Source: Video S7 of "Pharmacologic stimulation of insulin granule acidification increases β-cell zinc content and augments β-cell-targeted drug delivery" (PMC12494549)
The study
The authors look for drugs that change the zinc content of insulin-producing β-cells, study how cells control that zinc, and test whether it affects delivery of a zinc-binding drug.

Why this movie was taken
It is one of a set comparing vehicle, GR-46611, cAMP, ESI-05 (Epac2 inhibitor) and H89 (PKA inhibitor). Here the treatment is 10 µM GR-46611, described as a serotonin 5-HT1D receptor agonist. Islets from Ins2-Cre; ROSA mT/mG mice were dispersed, plated and left to attach for 24 h. Green is mEGFP, marking β-cells; non-β-cells carry mTomato, which the caption does not list as shown. Blue is TSQ, a cell-permeable dye that fluoresces when it binds zinc. Drug and TSQ were added together at time 0 and imaging started immediately. Single panel, live imaging over 4 h; the caption says 50 frames, the file has 60, so the frame interval is uncertain. Scale not given.

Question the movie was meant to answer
Does the TSQ signal change over time during GR-46611 treatment, and if so in which cells and where?

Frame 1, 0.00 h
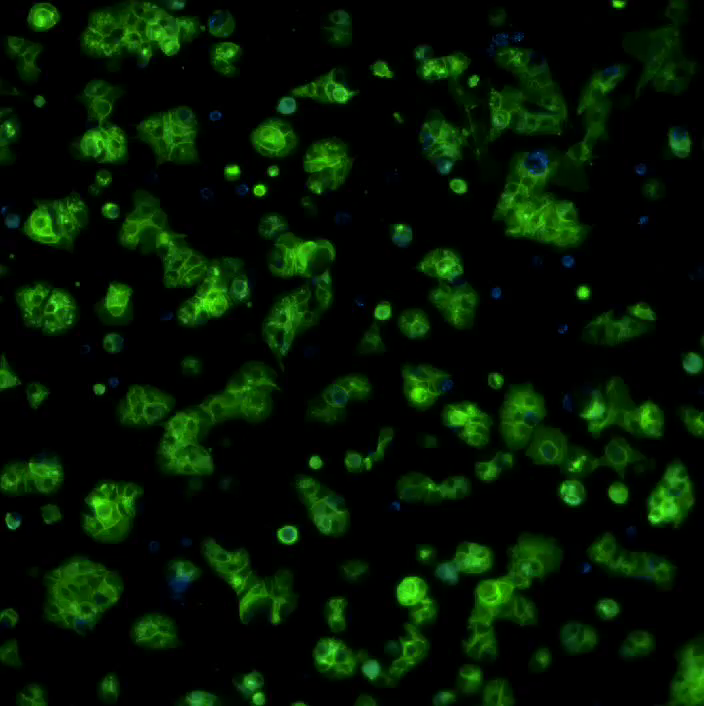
Dispersed mouse islet cells have re-attached as single cells and small clusters, and most of those visible are β-cells: Cre driven by the insulin promoter has switched on membrane-targeted mEGFP, which outlines cell-cell contacts within the clusters. Non-β-cells carry mTomato, so they may be present unseen. β-cells are known to be unusually zinc-rich because ZnT8 pumps zinc into secretory granules, where it helps insulin pack as hexamers and crystals, and exocytosis releases both together. Zinc content therefore reflects uptake, granule loading and secretion. GR-46611 is described as a 5-HT1D agonist; that receptor usually couples to Gi and lowers cAMP, and the companion cAMP, Epac2 and PKA conditions suggest the authors are testing this pathway.

At time 0, TSQ reports little zinc in most clustered β-cells. It is stronger in scattered small, rounded or speckled bodies with little mEGFP, probably non-β-cells or cells damaged by dispersion, and in some rounded mEGFP-positive cells. Some β-cells have flattened and spread, while others remain compact, so attachment is uneven. Since TSQ has only just been added, weak signal need not mean low zinc. Dye entry alone could brighten cells later, so attributing a rise to the drug needs the vehicle movie.

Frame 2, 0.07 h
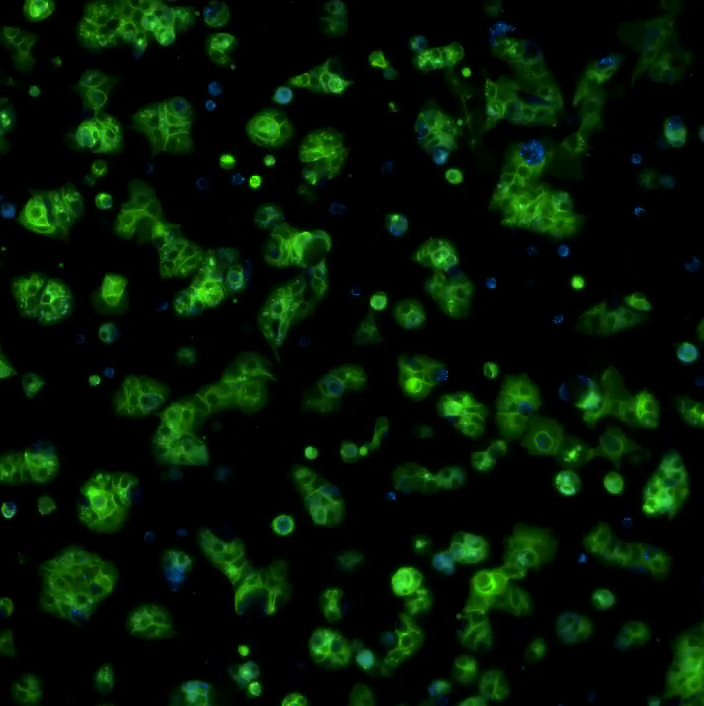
Within about four minutes, TSQ reports more zinc mainly in cells that were already positive, most likely because the dye is still entering and finding accessible zinc. Rounded mEGFP-positive cells brighten diffusely, whereas mEGFP-poor cells, alone or attached to clusters, show clearer puncta, although slightly sharper focus may contribute to the puncta. Puncta suggest zinc held in vesicles, such as granules or lysosomes. The diffuse signal could come from zinc in the cytosol or bound to proteins, perhaps more accessible in stressed cells. The mEGFP-poor cells could also include β-cells that escaped Cre recombination.

Most clustered β-cells gain little TSQ signal, and their contacts and spread shapes persist, so there is no sign of acute detachment or widespread death. Receptor signalling through Gi can lower cAMP within minutes, so a drug effect is possible, but the uneven early rise cannot separate it from dye loading.

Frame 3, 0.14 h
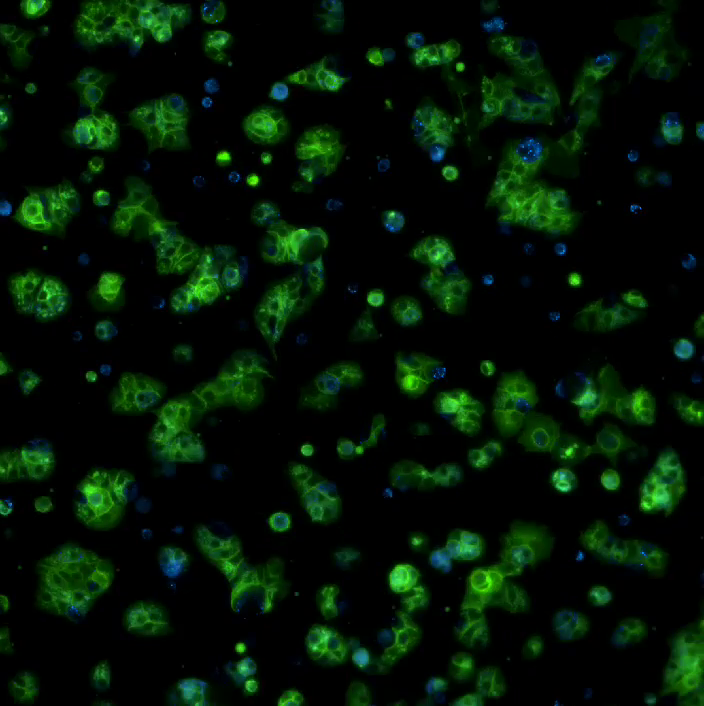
TSQ now reports zinc in more of the clustered β-cells, not just in the cells that were bright from the start. Several mEGFP-outlined cells gain a faint, diffuse interior signal, and a few show small puncta. The gain remains patchy even between touching neighbours, so the cells probably differ in accessible zinc or dye retention as well as dye exposure. The diffuse part fits TSQ bound to zinc in the cytosol or on zinc proteins, and the puncta fit vesicles, though they could also belong to overlying cells.

The mEGFP-poor cells keep the clearest puncta and brighten modestly. Some now visible may simply have come into better focus. A continuing rise across both populations still favours dye loading over a β-cell-specific drug response, although GR-46611 could contribute. Clusters keep their contacts and spread shapes, so the wider signal does not accompany visible cell damage.

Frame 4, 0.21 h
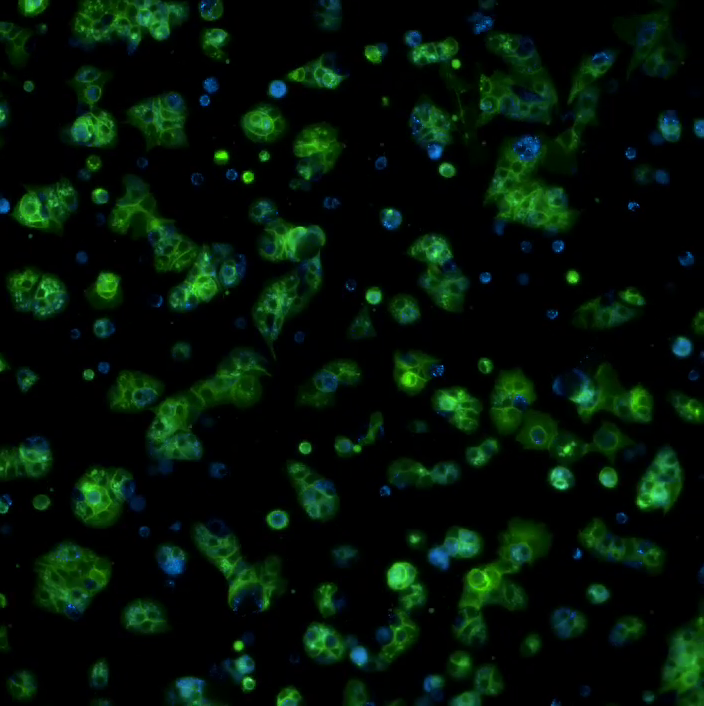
The cells keep gaining TSQ signal, and faster than in the previous step: in both the mEGFP-positive and the mEGFP-poor areas it rises by roughly 40% in about four minutes, so dye loading and zinc binding are still well under way. Much of the gain is diffuse, filling the interiors of clustered β-cells around dark areas that are probably nuclei. Puncta also sharpen in an mEGFP-poor cell wedged into a β-cell cluster, along the edges of an elongated cluster, and beside the ring of mEGFP inside one spread β-cell. That ring could be internal membrane around the nucleus or the outline of a second cell lying on top, so these puncta cannot be firmly assigned to the β-cell. A small focus change could also sharpen them.

Many flattened β-cells remain dim beside bright neighbours. Since TSQ is membrane-permeant, a difference in accessible zinc is more likely than blocked dye entry, although retention could also differ. No cell type clearly loses signal, so there is no visible sign of bulk zinc release. Contacts and spread shapes persist.

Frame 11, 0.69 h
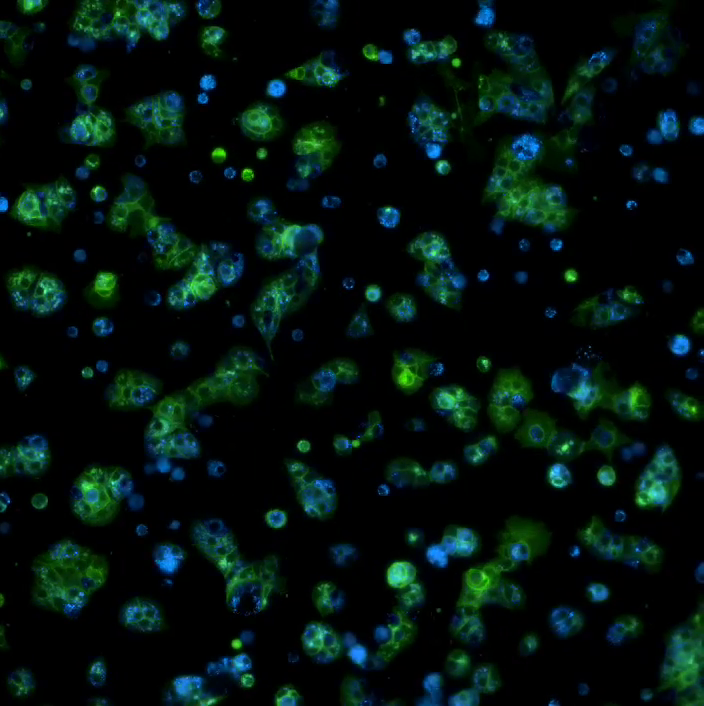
The β-cells now join the TSQ rise more fully: many mEGFP-outlined clusters gain interior signal and puncta, so more of their zinc is within reach of the dye. Puncta lie inside the cell outlines and around dark areas that are probably nuclei, which fits zinc in granules or lysosomes. Insulin granules are the likeliest source in β-cells, but TSQ alone cannot identify them, and it also binds zinc already held by proteins (PMC10141224), which could give the diffuse part. The mEGFP-poor cells brighten too, some strongly. A few flattened β-cells stay dim.

TSQ signal over the β-cells roughly doubles between 0.21 and 0.69 h. It climbs at a nearly steady pace, with no sign of levelling off, so loading is far from complete. Slow dye entry into cells and vesicles could explain this, as could drug-driven zinc retention through reduced secretion, but the rise in both populations does not favour a β-cell-specific effect. mEGFP fades slightly while TSQ climbs, arguing against bleed-through.

Puncta also appear outside the outline of one large mEGFP-poor body, probably in a thin unlabelled cell or in shed material. Most clusters stay attached.

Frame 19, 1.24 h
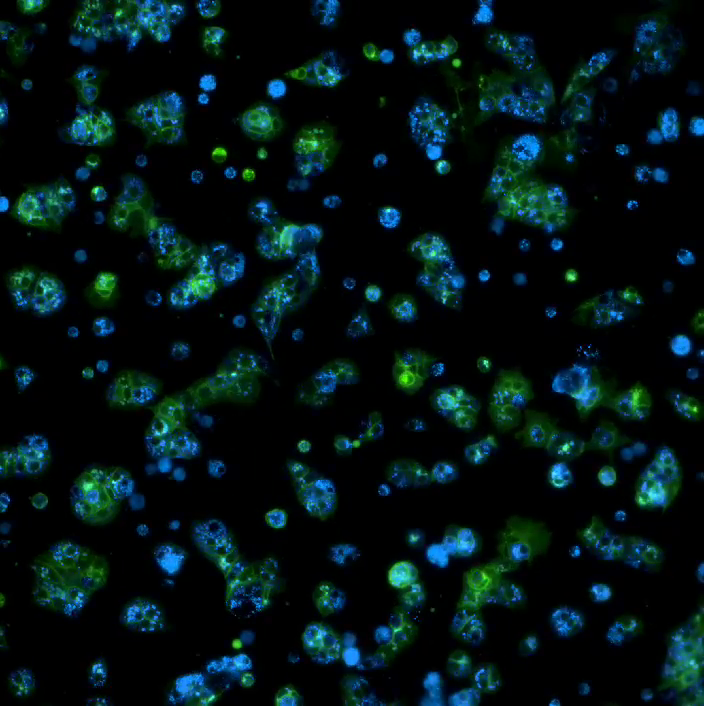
The β-cells keep gaining TSQ signal, most strongly at sites that were already bright. Puncta brighten through the interval and, from about 0.9 h, also become more numerous, by about a fifth, inside many mEGFP-outlined cells, mostly around dark, nucleus-sized areas. Some flattened β-cells that had stayed dim now show perinuclear puncta, though their thin spread margins remain nearly free of signal. The brightest diffuse rounded bodies change much less, probably because their display is near saturation.

This pattern suggests more dye-accessible zinc in granules or lysosomes rather than a uniform cytosolic rise. Zinc could be moving into vesicles, or being retained if Gi signalling lowers secretion; GR-46611, an amine, might also accumulate in acidic lysosomes and alter them. Slow dye entry remains possible, and sharper focus may exaggerate the puncta. Because mEGFP-poor cells gain puncta too, the response is not clearly β-cell-specific. Clusters stay attached, and mEGFP fades slightly, probably by bleaching.

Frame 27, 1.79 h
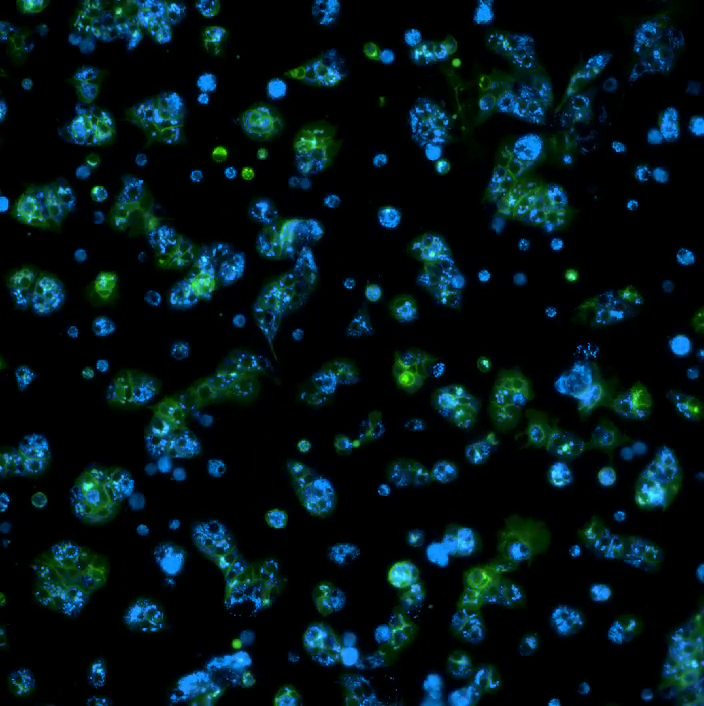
The β-cells continue the vesicular TSQ rise, with no sign of zinc loss so far. The gain is gradual, and it mostly strengthens sites that were already positive: puncta around the dark, nucleus-sized areas brighten and in places run together into patches. Vesicles may be gathering near the nucleus, or crowded vesicles may simply be too bright to resolve. mEGFP-poor cells show the same trend, including the large speckled cell on a β-cell cluster, whose interior fills in further.

Several flattened β-cells gain little and keep nearly empty margins, so accessible zinc still differs between cells sharing the same medium. Already bright, diffuse rounded bodies change little, perhaps because their display is near saturation.

A rise this long fits zinc accumulation or retention in granules or lysosomes, but slow TSQ partitioning into vesicles could look the same. Its presence in both populations still argues against a purely β-cell-specific drug effect. Cell contacts and spread shapes largely persist, so widespread injury is an unlikely cause.

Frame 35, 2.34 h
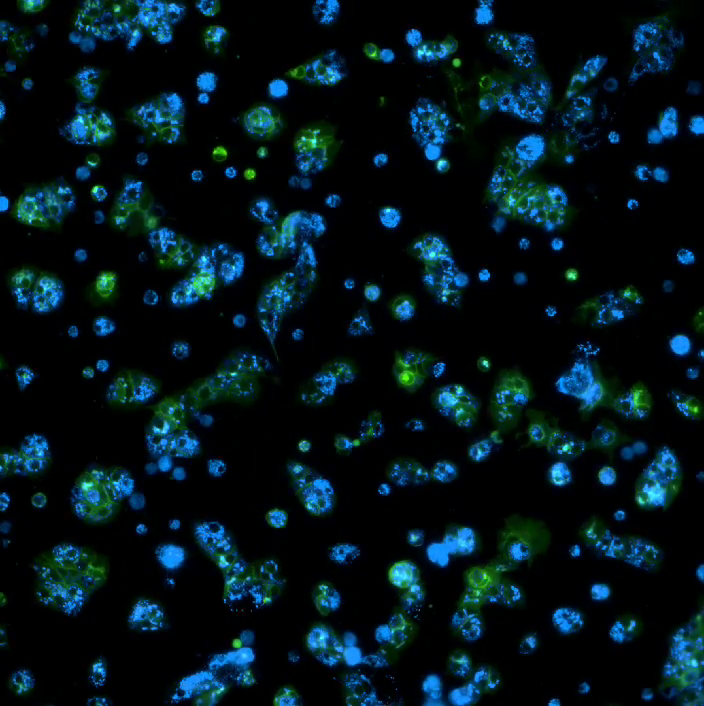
The β-cells hold their vesicular zinc signal and add only a little, so the TSQ rise has slowed since the previous interval, though it may not have finished. Puncta remain packed around the dark, nucleus-sized areas, and several flattened β-cells stay dim. No population visibly loses signal, which argues against large net zinc release, though brightened puncta could hide small losses.

The clearest change is in one isolated mEGFP-poor body: between about 2.0 and 2.34 h, its irregular bright core with surrounding puncta draws together into a rounder, more evenly filled body. Its footprint shrinks by nearly a tenth while its total TSQ signal hardly changes, and a few puncta still show at its rim. This fits a cell that contracts or loosens its adhesion and so stacks its vesicles better than one that gains zinc. Vesicle leakage into the cytosol is not excluded, because the core is close to display saturation.

Elsewhere, puncta shift within attached clusters and a few cells reshape, showing that cells remain motile. Most contacts persist, so this single rounding does not indicate general drug toxicity.

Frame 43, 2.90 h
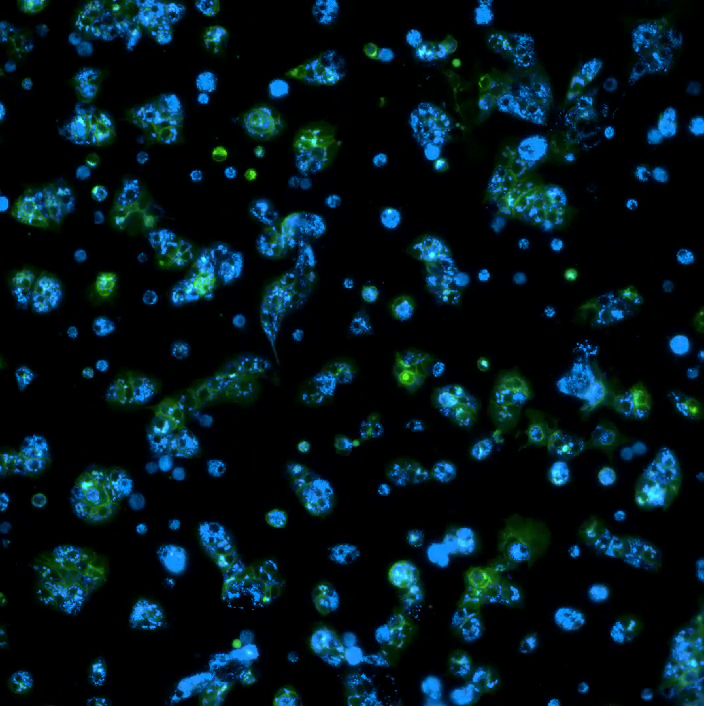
The β-cells largely hold their vesicular zinc signal, and the TSQ rise is now close to a plateau. Puncta stay packed around the dark, probably nuclear areas, with small gains such as more filled-in puncta toward the tapering end of one elongated cluster. Flattened, dim β-cells still have nearly empty margins. Dye binding may be near equilibrium, or zinc entry into vesicles may now balance its loss. Photobleaching or display saturation could also hide a slow further rise. No population visibly loses signal, so net zinc release is still not evident.

The mEGFP-poor body that rounded earlier begins to spread again: it lengthens, its footprint recovers about half of what it lost, and puncta reappear beside the bright core, while its total TSQ signal stays nearly constant. Its rounding was therefore most likely a reversible contraction that stacked its vesicles, and the return of distinct puncta argues against wholesale vesicle leakage.

One slender mEGFP-positive cell slowly draws in its tapered end, and puncta shift locally inside attached clusters, consistent with vesicle movement or cell reshaping. Most contacts persist, giving no sign of spreading toxicity.

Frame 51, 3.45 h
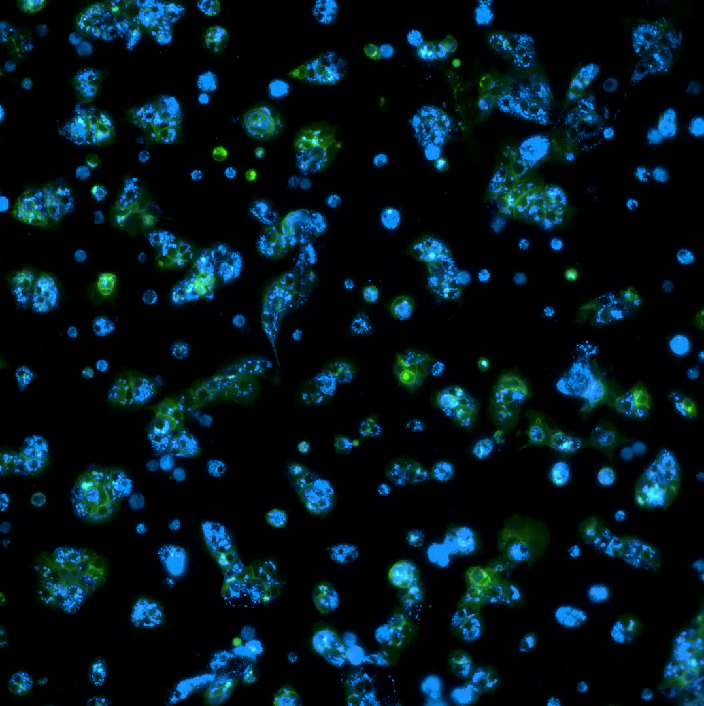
The β-cells hold their vesicular zinc-dye signal at a plateau through this half hour: puncta stay packed around the probable nuclei, with at most a few per cent of further gain and no consistent loss in either mEGFP-positive or mEGFP-poor cells. Dye binding near equilibrium explains this most simply, though balanced zinc uptake and release, or display saturation, could look the same. Flattened β-cells with sparse TSQ signal remain sparse after more than three hours, so slow dye entry alone is an increasingly unlikely reason for their difference. They probably have fewer zinc-rich vesicles or retain less dye.

The visible activity is mostly movement. The isolated mEGFP-poor body that had rounded is fully lengthened again, with distinct puncta beside its bright core, so it survives as an intact, motile cell as far as its shape shows. Puncta rearrange locally within clusters, and one elongated cluster shifts slightly while staying attached. In a bright, mEGFP-poor group, a broad patch narrows and separates into smaller patches and puncta, probably because cells reshape or spread apart; local zinc loss is possible but not shown. Contacts persist elsewhere, giving no sign of widespread injury or bulk zinc release under GR-46611.

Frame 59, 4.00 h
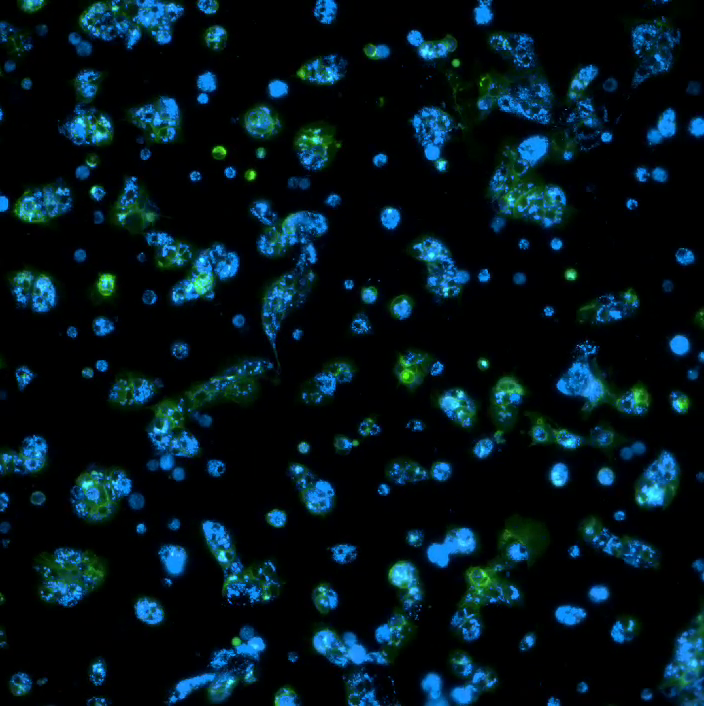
The β-cells end the four hours with their vesicular zinc-dye signal still at a plateau: puncta remain packed around the probable nuclei, sparse flattened cells stay sparse, and neither population shows a consistent gain or loss.

The clearest change is in one small, isolated mEGFP-positive cell. Its elongated body, with puncta to one side, shortens into a compact, rounder form in which TSQ and mEGFP lie closer together. Contraction or partial loss of adhesion would stack its vesicles and membrane, so its stronger signal need not mean more zinc. A nearby spread β-cell also draws in, with its puncta gathering closer together. These changes are local and most contacts hold, so they do not show general toxicity.

Across the movie, TSQ rises and then levels off, mainly in perinuclear vesicles of β-cells and mEGFP-poor cells alike. In the companion vehicle movie TSQ follows nearly the same course, reaching half of its rise at about 0.8 h as here, so dye loading and binding explain the general shape without the drug. Extra zinc retention through Gi signalling remains possible, but would have to show as a difference in amount that these two fields cannot settle.

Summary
Β-cells concentrate zinc in insulin granules, mainly through ZnT8 (PMC5947572), and secretion releases it with insulin. TSQ reports the zinc it can reach, including some bound to proteins (PMC10141224). At 0 h, mEGFP-marked β-cells formed attached clusters with little TSQ signal, while small, rounded, mEGFP-poor bodies were already positive. TSQ then rose continuously in both populations, as expected if dye was entering: by 0.69 h many β-cells had interior signal and puncta, half of the whole rise was reached at about 0.8 h, and between about 0.9 and 1.24 h more puncta appeared around their probable nuclei. These are probably granules or lysosomes. About 90% of the rise was complete by 2.1 h, and the signal was near a plateau from 2.90 to 4.00 h, with no population-wide loss. Some β-cells stayed TSQ-poor throughout. A few cells rounded or drew in their ends, one of them reversibly, but most contacts held, so general toxicity was not evident. The vehicle movie follows almost the same time course, so dye loading and binding explain it without the drug.

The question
Yes: TSQ signal rises strongly during GR-46611 treatment, then levels off. The rise occurs in many mEGFP-positive β-cells and in mEGFP-poor cells, so it is not β-cell-specific. In attached cells it is largely punctate and perinuclear; many rounded bodies instead show diffuse signal. The frames at 0.00, 0.21, 0.69 and 1.24 h show the rise, and 2.90 and 4.00 h the plateau, though bright cells may be saturated. The companion vehicle movie also rises strongly and with the same half-time, about 0.8 h, so the rise itself is not evidence that GR-46611 raised zinc. Whether the drug adds to the final level cannot be read from these two movies, which show different fields with unknown display scaling. In the companion movies that show mTomato, the areas of non-β-cells also gain TSQ, but end dimmer than those of β-cells; overlap with neighbours may add to their signal. Exact times depend on the uncertain frame interval.

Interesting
1. Touching β-cells differ persistently. Some strongly mEGFP-positive cells remain TSQ-poor at 4.00 h beside bright neighbours. They may have fewer zinc-rich granules, less ZnT8 or poorer dye retention, and thin cells simply hold less. The difference is clear; its cause is uncertain. Fix after imaging and stain the same cells for insulin and ZnT8, then repeat with another zinc probe.

2. The vesicular signal may need acidic vesicles. In the companion movie with GR-46611 plus bafilomycin, which blocks the vesicle proton pump, TSQ rises until about 0.9 h and then falls close to its starting level, whereas here it keeps rising and holds. The contrast is clear; whether granules, lysosomes or both lose zinc or dye is not, and general harm from bafilomycin is possible. Co-image granule and lysosome markers, add bafilomycin without GR-46611, and add a zinc chelator.

3. One isolated mEGFP-poor body contracts from an irregular, speckled shape into an evenly filled one by 2.34 h, then lengthens and shows its puncta again by about 3.2 h, with almost constant total TSQ signal. Stacking of vesicles in a contracting cell explains this better than zinc release. The reversal is clear; the reason for contraction is unknown. Cell shape alone can therefore change apparent zinc brightness. Image in depth with a volume marker and a death dye.

